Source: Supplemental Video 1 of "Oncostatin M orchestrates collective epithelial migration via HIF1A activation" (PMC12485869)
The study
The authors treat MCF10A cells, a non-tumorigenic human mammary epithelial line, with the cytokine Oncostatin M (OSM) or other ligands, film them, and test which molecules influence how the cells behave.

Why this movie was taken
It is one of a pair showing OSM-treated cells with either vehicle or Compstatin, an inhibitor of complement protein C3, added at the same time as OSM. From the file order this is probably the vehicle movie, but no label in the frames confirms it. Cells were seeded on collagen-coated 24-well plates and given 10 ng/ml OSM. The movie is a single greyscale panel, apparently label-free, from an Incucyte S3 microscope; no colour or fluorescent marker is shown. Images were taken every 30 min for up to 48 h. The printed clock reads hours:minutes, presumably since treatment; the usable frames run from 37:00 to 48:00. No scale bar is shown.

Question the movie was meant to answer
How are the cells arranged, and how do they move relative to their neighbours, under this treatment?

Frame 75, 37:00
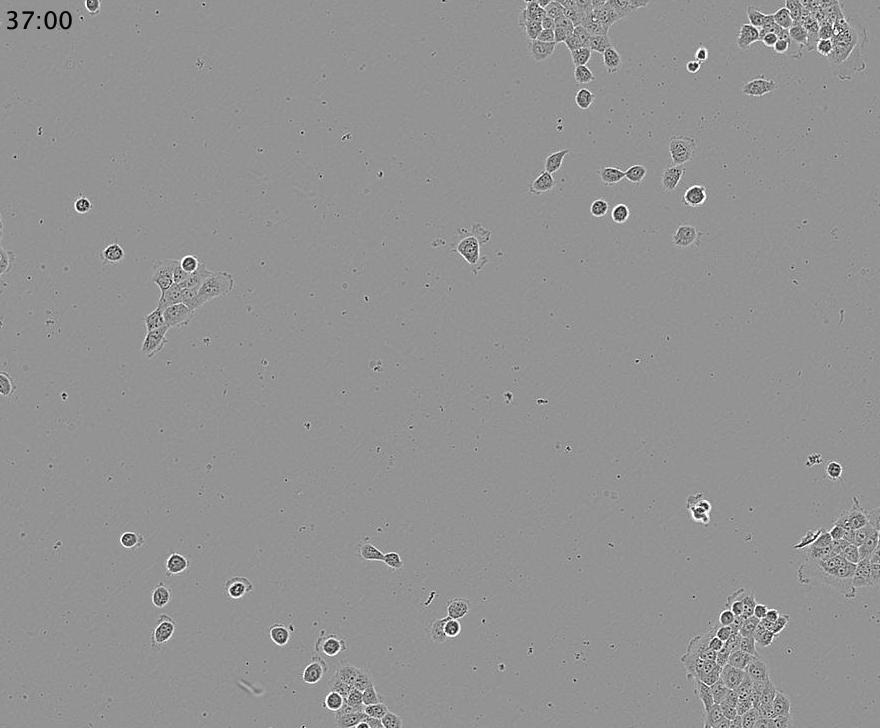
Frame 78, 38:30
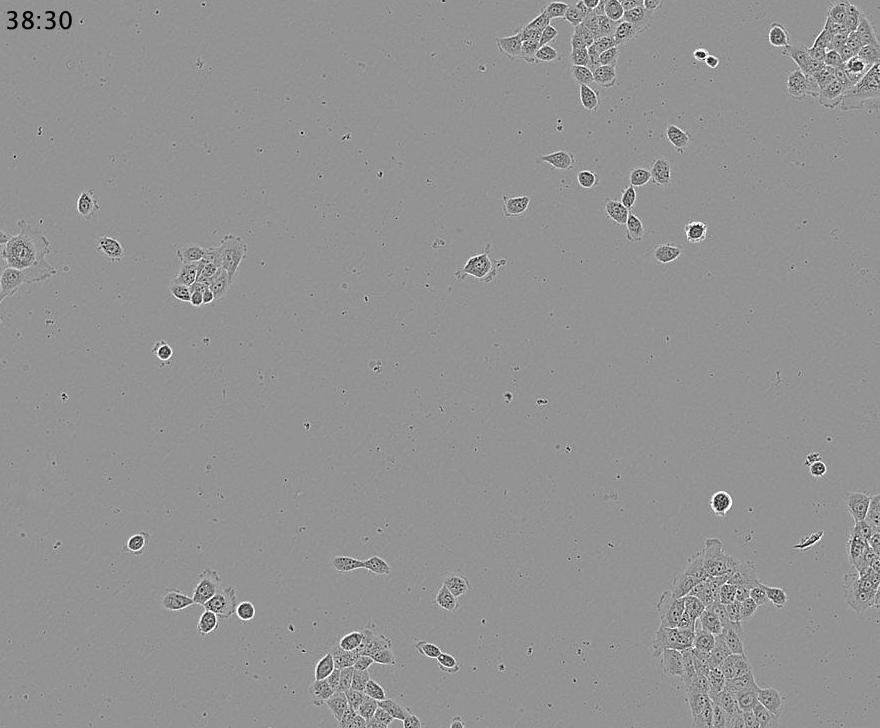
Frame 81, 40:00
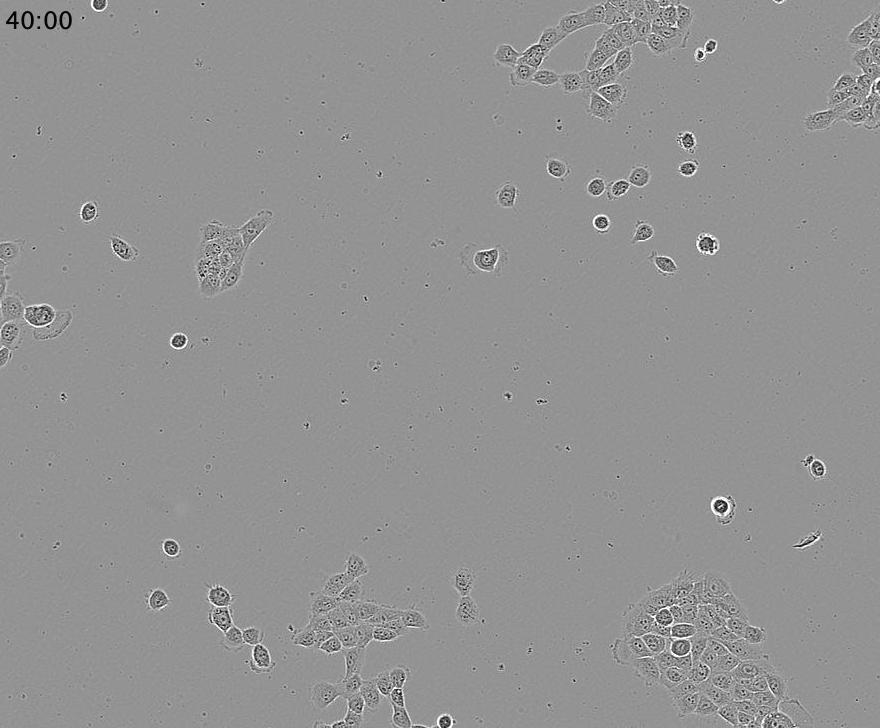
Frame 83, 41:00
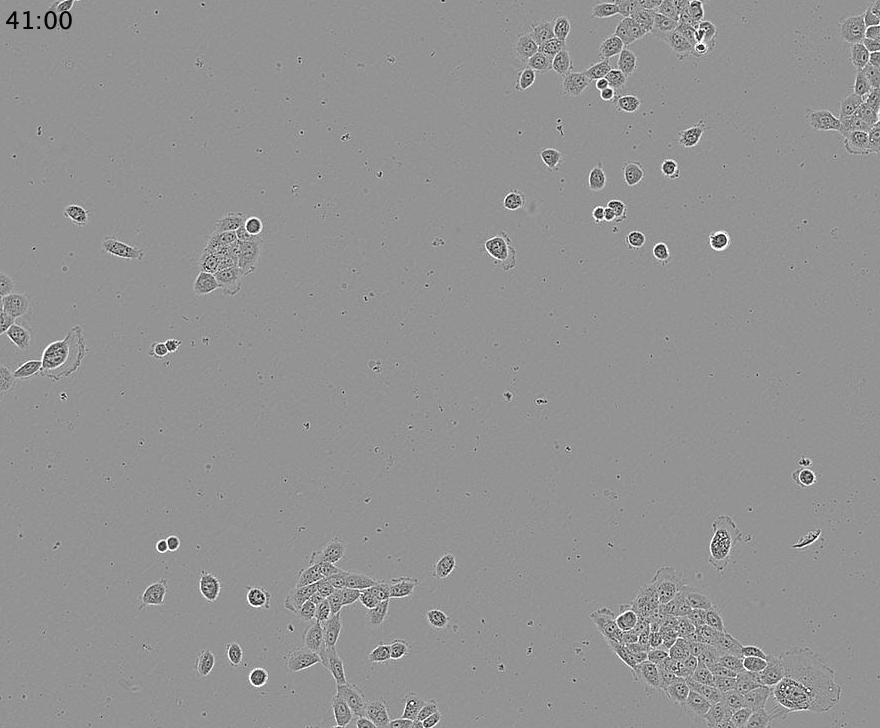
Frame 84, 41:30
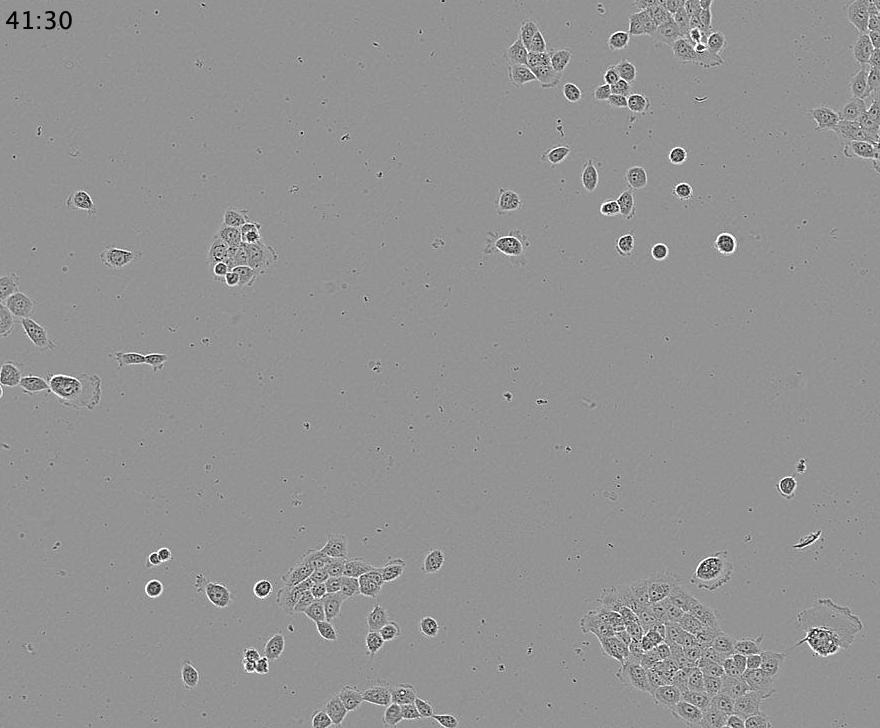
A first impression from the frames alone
A weakly spread, spiky cell state seems to persist through division into at least one daughter. Seen: one isolated cell stays round or spiky-rimmed from 37:00 to about 43:00, apart from a brief side lamella at 42:00-42:30. It becomes large, smooth and bright at 43:30 and is two touching cells at 44:00. These move apart by 45:00, one trailing a thin tail toward the other. One daughter can plausibly be followed as the spiky, ruffled cell of 46:00-48:00, which touches neighbours only briefly. The other stays round or capped by a small lamella, drifts away and never joins a group. Nearby singles of similar age spread and link repeatedly. This lineage reading revises Note 14, which took the spiky cell for a former branch cell of a chain. Inference: low spreading or weak adhesion may be a lineage property (integrin or cadherin level, or signalling state) and not just a passing contraction. If so, part of the scattered population could be a heritable low-adhesion state. The identity link is moderate because frames are 30 min apart.

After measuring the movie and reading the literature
Bright, ruffled cell's two daughters look alike
One unusually bright, ruffled breast epithelial cell divided and both daughters (2 of 2) stayed bright and ruffled for four hours, but only 1 of 3 bright mothers checked had both daughters stay as bright, so inheritance of a low-adhesion state is not established.

What would be needed first: a heritable low-adhesion state requires many families, cousins over a full cycle, and an adhesion or volume measure. None of these is available here. The sister test that could be run gave p=0.019 over five families, but 0.10 once the striking family was left out.

What is seen is one real family. A bright, spiky-rimmed cell is followed in every frame from 37:00 to 43:30, is two touching cells at 44:00, and its daughters are apart by 45:00. The mother ranks first of 12 nearby tracked cells for bright-rim pixels, and her daughters first and third of 24. A second brightness measure does not single out the upper daughter.

Two further bright mothers were followed by hand. One at the left fell from 97 bright pixels to 67 and 56 in her daughters; one in the same group fell from 92 to about 82 (raised by touching neighbours) and 61. So both daughters stay fully bright in 1 of 3 families. By rank the picture is softer: 4 of 6 daughters are still in the top quarter of their surroundings. This is partial resemblance, not a switch-like state, and fits the slow drift of brightness seen along tracks in general, with correlation 0.46 after four hours. An earlier draft of this report used another family as a counterexample; its mother had been misidentified, and it is withdrawn.

Two parts of the original reading fail in the pixels. The cells are not small in outline: areas are at or above most neighbours. And the lineage is not steadily solitary: the mother adjoined others in most frames from 32:30 to 36:30, and the upper daughter does so from 46:00. Only the lower daughter stays alone.

My explanation is slow ordinary variation plus transient sister resemblance (65%), the latter described in a heritability study of cell speed (PMC7211847). Inherited large size is the main rival (15%). A lasting low-adhesion lineage state stands at 10%. The cause is untested in every case.

The source paper shows population averages only, in the text and Figures 1, 3 and 4 that I read. An earlier study of the same cells and ligand named parent-to-daughter heritability of shape-and-motion states as future work (PMC10160022). What is left as new is one family in one movie, and that is modest.

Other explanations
1. Large cell size passed to daughters. About 15%. For: M at division is 804 px, 86th percentile of 22 bright round singles; A and B exceed most peers. Against: mother 216 was 784 px at division with fading daughters. Volume and DNA not measurable here.
2. A lasting lineage state of low adhesion or contractility (first reader). About 10%. For: 2 of 2 daughters of M, and percentile resemblance in 4 of 6 daughters overall. Against: only 1 of 3 bright mothers passes it fully to both; M and A spend hours beside neighbours; areas are not small; sister test without M is p=0.10; no marker.
3. Isolation causes rounding and ruffling. About 7%. For: M (from frame 75) and B are isolated. Against: A stays ruffled beside neighbours in frames 93-97 and M was bright in contact in frames 66-70.
4. Identity swap or focus artefact. About 3%. Against: few close neighbours at most steps, flat mean intensity, smooth cells in the same frames.

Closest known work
Nearest: PMC7211847 (opened by passages). Heritability of cell speed between mother-daughter, sister and cousin cells in MCF7, MDA-MB-231, HT1080 and HeLa; warns of transient sister similarity. Same: a live-imaged trait resembling the mother's. Differs: speed, not thickness or ruffling; cancer lines; 52 or more families in the rows I read.
PMC10160022 (opened by passages). MCF10A with OSM and other ligands, every 30 min for 48 h, with morphodynamic states including rounder separated cells; names parent-to-daughter heritability of such states as future work. Same: system. Differs: inheritance not measured.
PMC5356442 (opened by passages). Clone-stable epithelial/mesenchymal ratio, heritability 0.89. Differs: barcodes over weeks.
Abstracts only: PMC6418128, PMC7614879, PMC6122981, PMC10165398, PMC9546880, PMC12496203.
Left as new: one MCF10A family in which a bright ruffled look spans one division, with two weaker families.

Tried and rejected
ERROR IN MY FIRST DRAFT, withdrawn: I used division event 8 as the offspring of bright track 244. A check shows its mother is track 246, an ordinary cell; track 244 divides at frame 83 into a crowd and its daughters cannot be separated, so that family is not counted. Track 141's family was followed by hand instead.
The claim needs three tests. (a) Sister against unrelated pairs: run, p=0.019 with M, 0.10 without, 5 and 4 families only. (b) Mother-daughter regression: not run; 3 hand-checked bright families are too few and dim mothers were not hand-followed. (c) Adhesion, volume or DNA, and cousins over a full cycle: cannot be run on this label-free movie with 4 h after division.
Other limits: of 11 automatic candidate divisions several merge or lose a daughter; the automatic follower loses daughter A, so hand positions were used; the 97th-percentile halo did not single out A; disc counts include touching neighbours' rims (A late, 141's upper daughter); left-side percentiles have few peers. M could not be traced to a definite parent before frame 66.

